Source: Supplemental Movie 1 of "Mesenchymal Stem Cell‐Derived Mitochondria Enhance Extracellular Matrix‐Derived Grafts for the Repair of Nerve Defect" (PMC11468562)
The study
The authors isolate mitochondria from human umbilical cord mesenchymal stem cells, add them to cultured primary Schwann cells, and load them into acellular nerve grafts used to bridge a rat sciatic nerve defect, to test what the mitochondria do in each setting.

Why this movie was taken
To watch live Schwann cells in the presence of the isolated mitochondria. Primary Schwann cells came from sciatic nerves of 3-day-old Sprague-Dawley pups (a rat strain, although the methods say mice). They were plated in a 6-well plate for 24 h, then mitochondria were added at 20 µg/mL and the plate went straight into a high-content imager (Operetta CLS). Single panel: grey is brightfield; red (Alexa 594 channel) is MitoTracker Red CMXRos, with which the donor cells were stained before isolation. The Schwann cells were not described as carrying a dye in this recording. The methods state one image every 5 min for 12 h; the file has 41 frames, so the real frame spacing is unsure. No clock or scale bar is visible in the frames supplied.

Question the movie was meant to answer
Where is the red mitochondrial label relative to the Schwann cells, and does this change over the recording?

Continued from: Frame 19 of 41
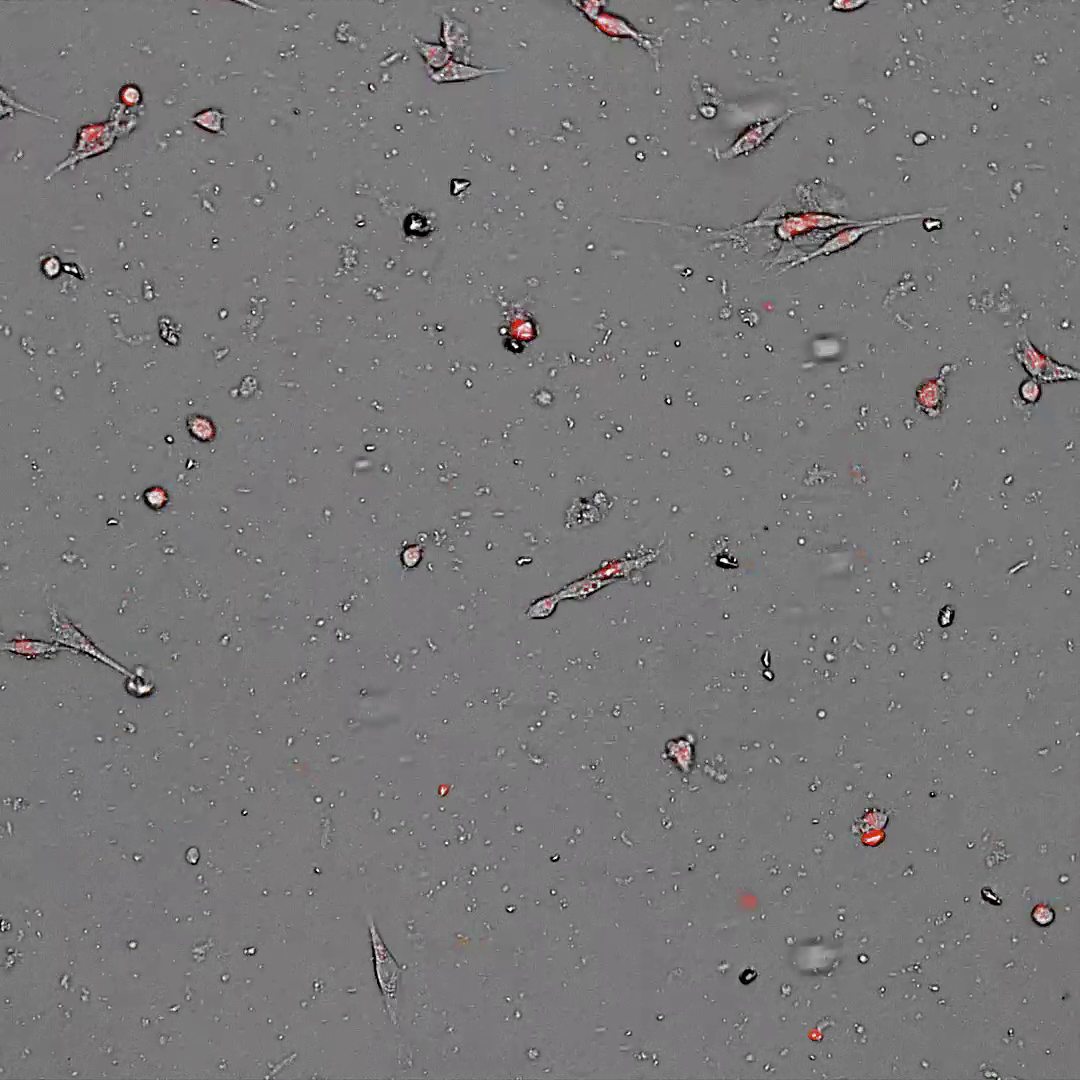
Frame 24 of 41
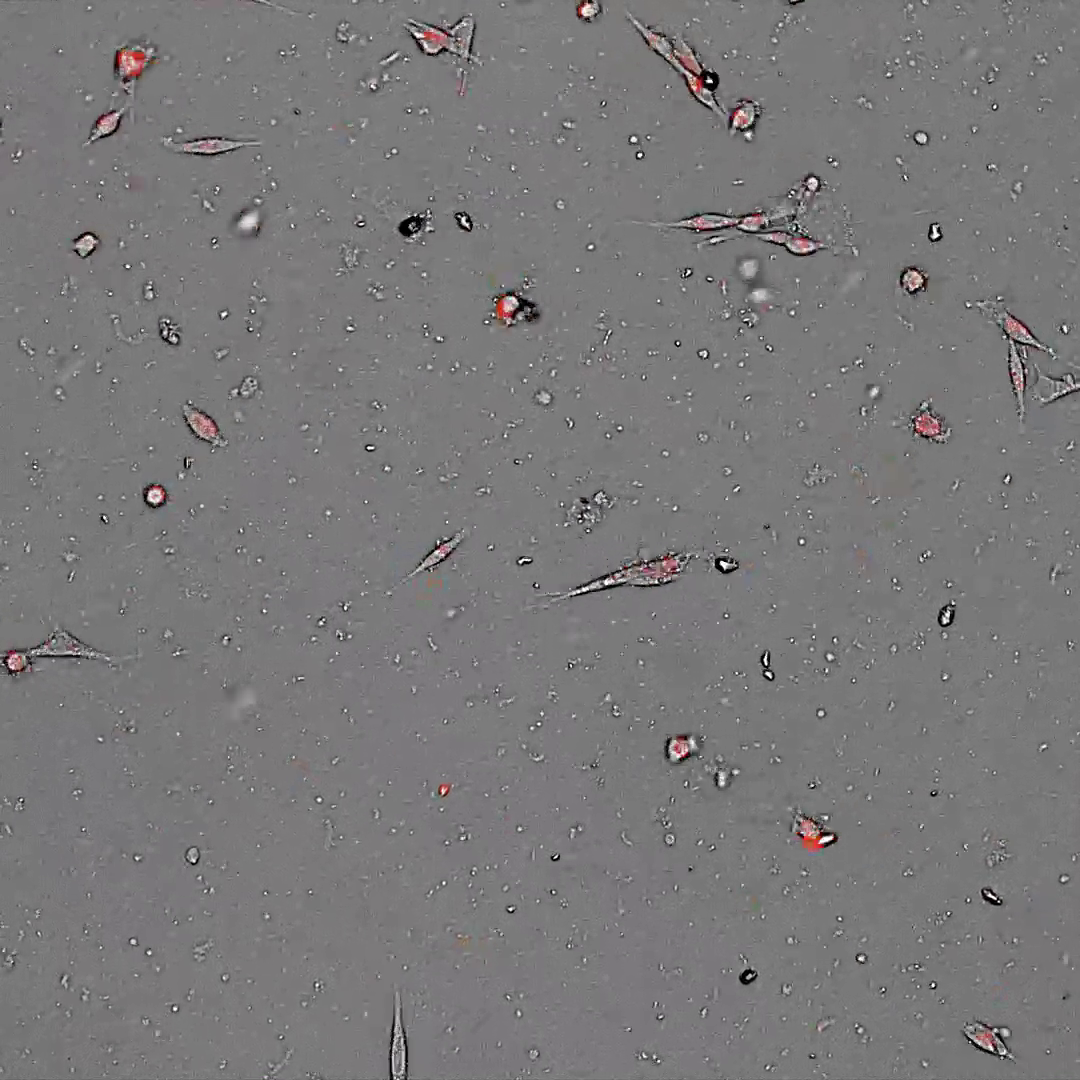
Cells that already carry MitoTracker are spreading and crawling, so label is appearing in more Schwann-like spindles without visible particle entry. A rounded labelled cell left of centre becomes a bipolar spindle over several frames, and the round cell at the right edge does so within about one frame. Near the top, a labelled round cell lands, tapers within a frame and joins a labelled spindle, so the brighter chain there gained a whole cell. The small triangular cell in the upper left also lengthens, its faint label spread along its body.

In the upper-right cluster, one bright body gives way to several slim, dimmer ones. Overlapping cells probably slid apart; division is possible, but no clear mitotic rounding or cleavage is visible.

The lower-right cell crawls away with the bright fragment still at its edge. Moving together suggests attachment, but the fragment's label remains largely outside the cell outline, so internalisation is still unproven.

The bottom spindle migrates and stays almost label-free. The left spindle broadens with only faint specks while its neighbour, back as a bright round cell, touches it. Contact alone still transfers no obvious label.

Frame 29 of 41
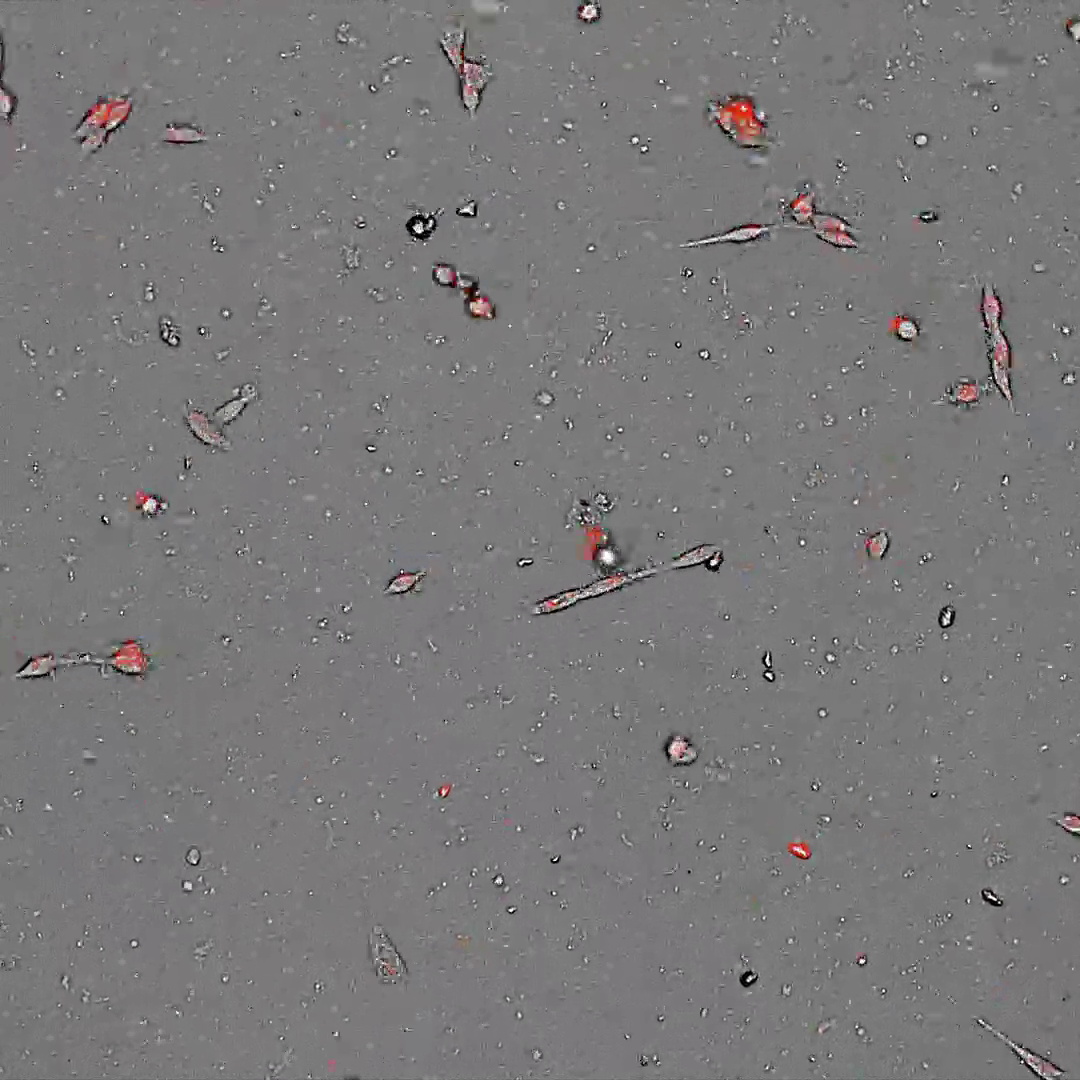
Cells are contracting or losing adhesion, and one cluster now gains more label than packing alone readily explains. At the top, the slim, dim chain and its round neighbour draw together stepwise into one compact, intensely labelled clump. In the last step, within one frame, displayed signal rises about 1.6- to 2-fold and labelled area about 1.4-fold. Actomyosin contraction and overlap should concentrate existing organelles, though they can also lift faint label into view. A dark floating body touches the chain at the start, so a settling labelled cell may have added dye; uptake is possible too. The isolated fragment is no brighter, which argues against changed exposure.

At lower right, the cell beside the bright fragment rounds up and disappears, probably detaching, while the fragment stays behind. The fragment was therefore not inside it, and the earlier apparent attachment was at most loose.

The left spindle becomes a bipolar cell with more label along its body. A rounded labelled body then sits on its strand, beside the far end, for one frame; as it goes, the far end is left large and bright. A labelled cell crawling along the strand and joining fits best, but label transfer is possible.

The bottom spindle retracts its long tail into a broad cell yet shows only faint specks. The left-of-centre spindle that spread from a bright round cell loses about half its signal, and a newly settled cell beside it spreads with little label.

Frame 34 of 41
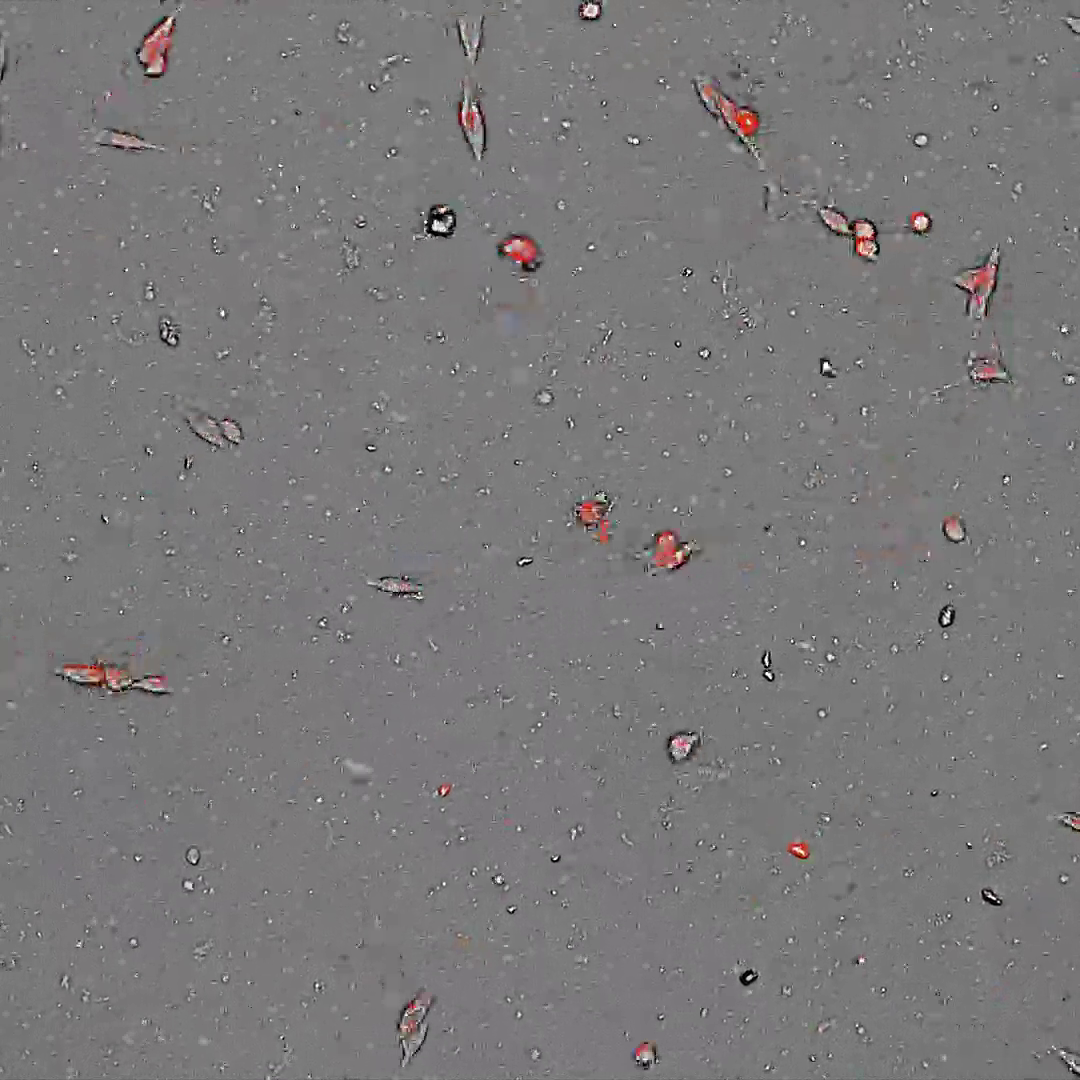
Schwann-like cells are contracting, sliding together and pulling apart, and MitoTracker partly follows that packing. The long central chain collapses within about one frame into a rounded, bright end beside a slim spindle, then becomes one compact, strongly labelled group. Its displayed signal more than doubles at the collapse and about triples two frames later, and labelled area grows as well. Actomyosin contraction and overlap would brighten it, but so large a gain leaves uptake or a newly arrived labelled cell open, and the jump is too fast to follow every cell. The top clump relaxes into a dimmer spindle with an intensely labelled round cell still on its flank.

The bottom spindle is the most interesting case: it lengthens, crawls, then shows more label in a broader body. However, another cell enters from the adjacent edge and meets it just beforehand, so overlap or mistaken identity competes with uptake or transfer.

On the left, the two bodies close their gap and overlap with label along the joined cells, favouring crawling together over traffic through their strand. The faint pair left of centre stays nearly unlabelled despite prolonged contact; the label of its once-bright member is now barely visible.

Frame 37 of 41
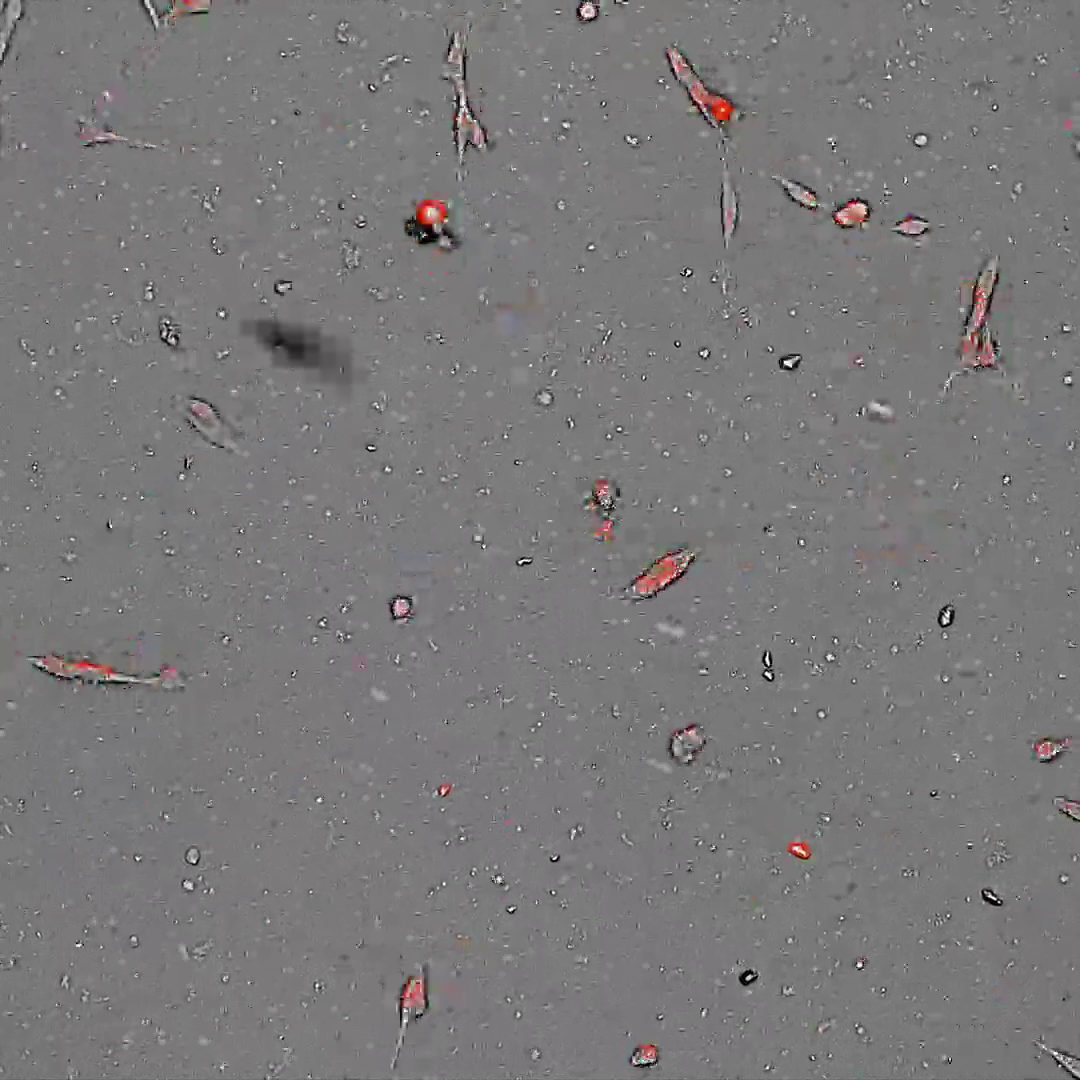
Schwann-like cells are re-spreading and regrouping, and label and shape do not always change together. The compact central group lengthens into a broad spindle within about one frame and keeps strong MitoTracker through most of its body, with no fall in total displayed signal. Its earlier brightening was therefore not only a temporary effect of packing: more label is now visible there, whether taken up or brought by another cell. The small spindle left of centre rounds up just as fast but stays only faintly labelled. Contraction therefore cannot account for every difference in brightness; cells probably also carry different amounts of dye.

The bottom spindle draws out a thin tail while label persists in its compact body. That favours label held by the cell over a passing particle, but its source remains uncertain after the earlier encounter.

In the upper-right cluster, a labelled round cell flattens into a dimmer spindle. A slim cell extends below the top clump with little label, despite apparent process contact. A loose labelled body joins an unlabelled one, but its signal sits beside it and shifts, suggesting aggregation rather than uptake.

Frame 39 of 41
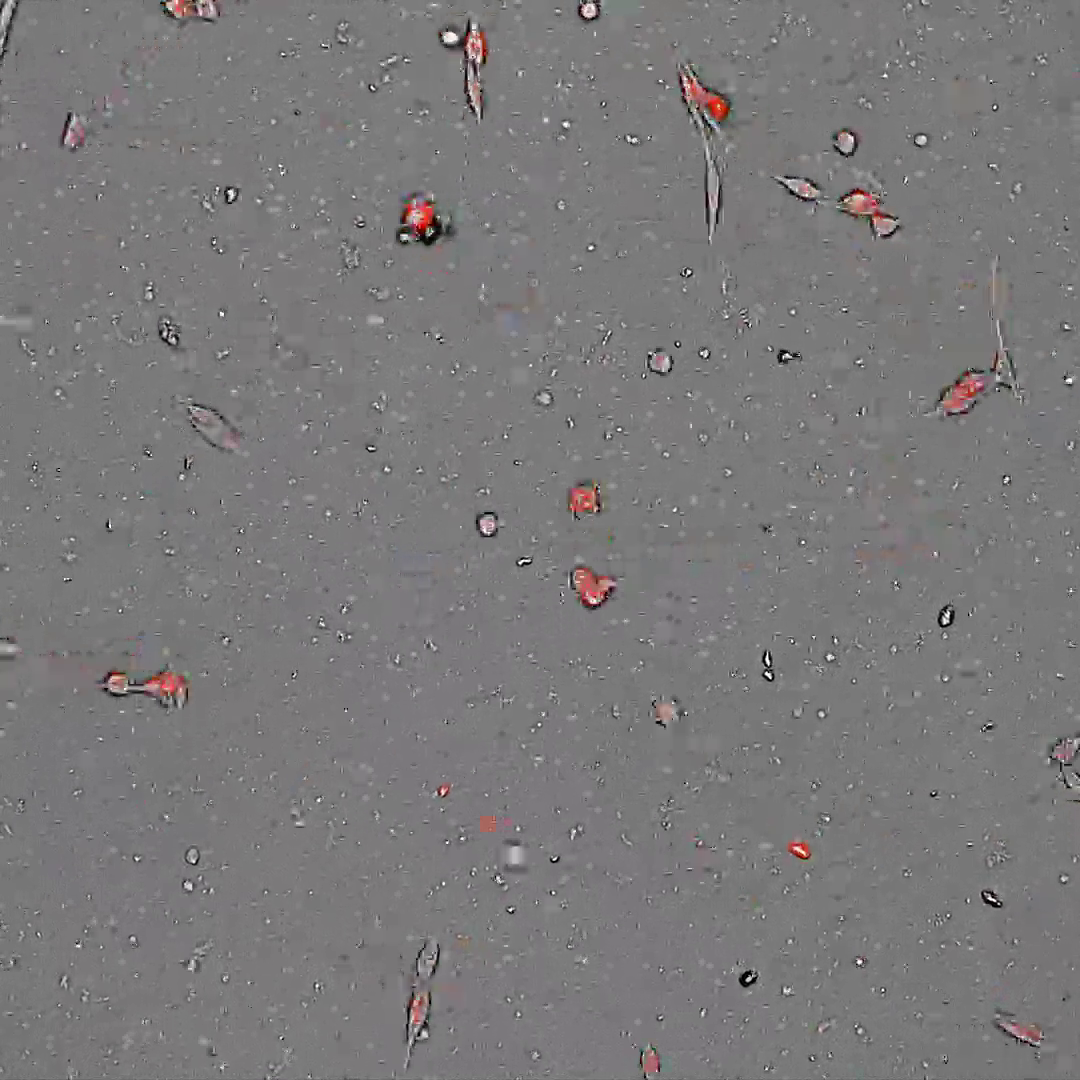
Schwann-like cells are pulling apart, and MitoTracker mostly stays with individual cell bodies instead of evening out between neighbours. At the right edge, a strongly labelled cell slides off a slender partner over two frames, leaving it thin and nearly label-free; their earlier shared signal was therefore probably mostly overlap.

The bottom spindle now looks like two cells end to end, one labelled and one almost without label. This strengthens the mistaken-identity reading of its late gain, although one cell with organelles confined to one half is possible.

In the left pair, strong label shifts toward the inner end, then the chain contracts into two bodies joined by a strand. A cell body sliding along its partner fits best, but transfer is not excluded. The central spindle gathers toward one end and retracts into a lobed, bright shape, as actomyosin contraction would produce.

The loose body's label now coincides with its outline, so it may be a labelled cell coming to rest, not an aggregate.

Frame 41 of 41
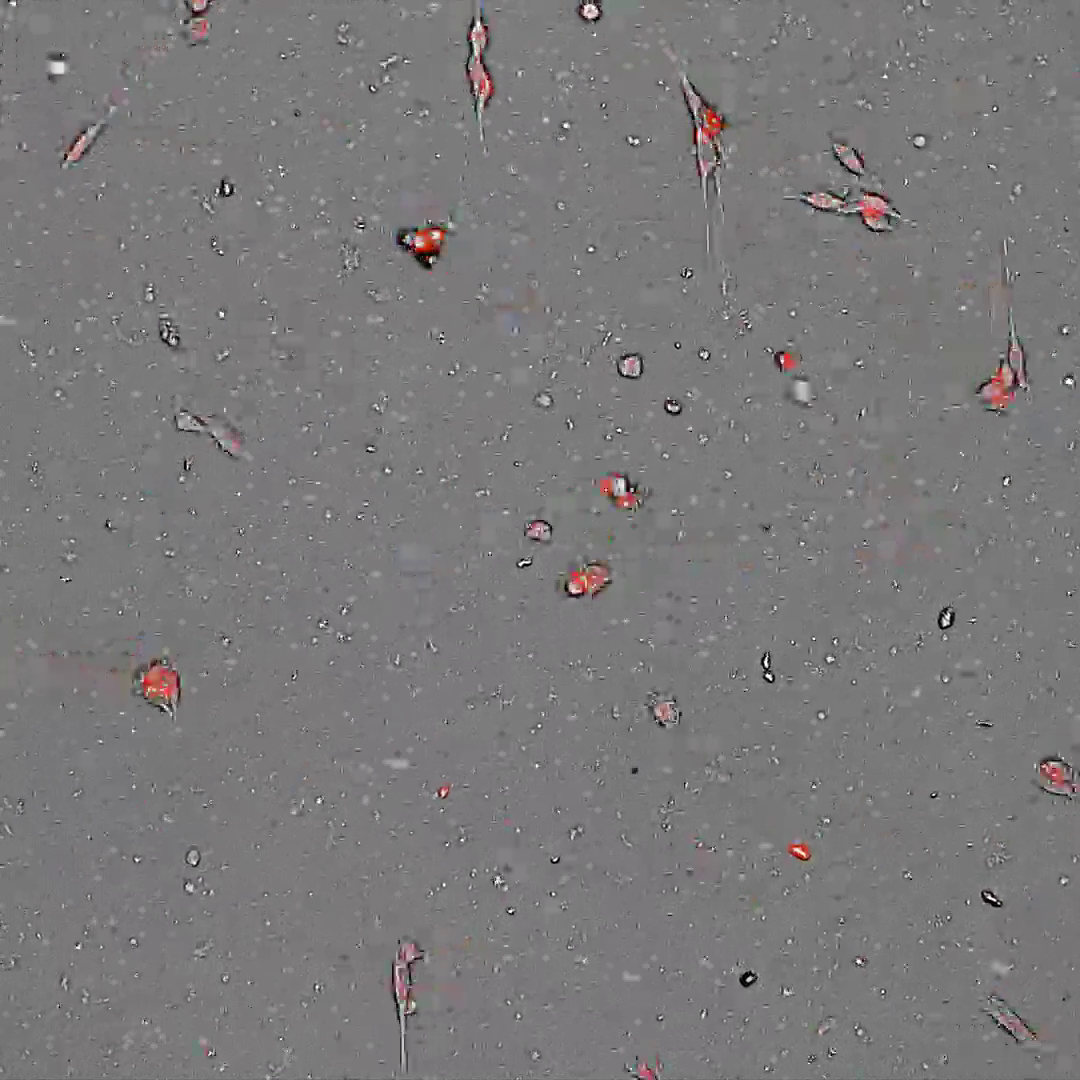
Schwann-like cells end the recording still regrouping, with MitoTracker in many attached cells but its route unproven. The left pair closes its strand within one frame into a single compact, labelled mass, gaining only about a fifth in displayed signal, as contraction or crawling together would produce; fusion cannot be inferred. At the right edge, the labelled cell slides back against its slender partner, which now shows faint label. Likewise, the slim cell below the top clump draws up against it and gains signal while the group's total falls. Both gains follow renewed contact, so transfer is possible, but overlap is simpler.

The bottom spindle's nearly unlabelled half pulls away as a small stellate cell, separated by a gap, and then rejoins the labelled half. This makes two cells the best reading. The stellate cell shows a little label while apart, and both carry pale signal after rejoining, so transfer, uptake or overlap could contribute. The faint pair left of centre narrows at its middle yet stays almost unlabelled.

The loose body's label again sits beside its outline, so it had not settled as I suggested. The lower-right fragment remains outside cells. Displayed label across the field is now about 2.5 times that at the start while the fragment is almost unchanged, but settling labelled cells contributed, and no particle was seen entering.

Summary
Cultured Schwann cells adhere, extend actin-driven processes, crawl and contract while MitoTracker-labelled donor material is present. If the 41 frames cover 12 h, each interval is about 18 min, but the spacing is unconfirmed.

At frame 1, most spread cells lacked visible label, which was strongest in rounded bodies and fragments. Some rounded labelled bodies proved to be living cells: they settled, spread and became spindles (frames 3–21). Over the whole field, displayed label was roughly flat until about frame 16, then climbed to about 2.5 times its starting level by frame 35, and the labelled area about tripled. An isolated bright fragment stayed almost constant, so the rise is not an exposure change. Between frames 19 and 34, signal often brightened on compaction and dimmed on spreading, as expected if actomyosin contraction and overlap stack organelles. Packing was not the whole cause: labelled area also grew, and the central group kept its signal when it re-spread (frames 34–37). By frame 41, most attached cells showed some label and several had gathered into bright clusters, while the pair left of centre stayed faint.

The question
The movie answers this partly. Label shifts from mainly rounded bodies (frame 1) toward attached, Schwann-like cells (frames 19, 34 and 41), where it often lies within the cell outline, and its total rises. This population-wide gain is compatible with gradual mitochondrial uptake and is the best evidence for it here.

The route is not shown. No particle was seen entering a cell, and whole labelled cells settled and joined groups (frames 3, 14, 18 and 20). Brightfield overlay cannot separate internal from surface label. Dye could also move without mitochondria: in other cell types MitoTracker transfers independently of mitochondria, with contact (PMC10917768) or through conditioned medium (PMC13030966). The bottom spindle's late gain (frames 33–34) followed contact with a second cell, which was clearly separate in frame 40, so it is not decisive. The right-hand stellate cell became labelled in the frame when a labelled round body touched it (frame 9) and kept the label, but delivery, uptake and contraction are not separated.

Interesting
1. Labelled whole cells settle and spread (frames 3, 14, 18 and 20). They could be carried-over donor cells, or loosely attached Schwann cells that took up mitochondria or dye early. That they spread is fairly certain; their origin is unknown. Human nuclear antigen with SOX10 or S100 staining, plus filtered-supernatant and dye-leak controls, would separate these.

2. Some cells bright at the start lose label while the population gains it. One anchored round cell fell to under half its initial signal by about frame 10, then spread into a spindle that became one of the faint pair left of centre. Thinning on spreading, bleaching or dye loss could explain it, and escaped dye might stain neighbours. Touching cells still often keep unequal label (frames 14, 24 and 39). I am fairly confident of the fading and the unevenness, not their cause. Donor mitochondria carrying a genetically encoded tag, with human mitochondrial DNA detection and lineage staining, would test it.

3. A cell beside the bright lower-right fragment crawled off with it at its edge, then disappeared and left it behind (frames 19–29). The fragment ended away from its starting site, suggesting surface adhesion and dragging without engulfment. I am moderately confident; flow could contribute. Confocal imaging with a membrane dye and integrin or actin inhibitors would test this.

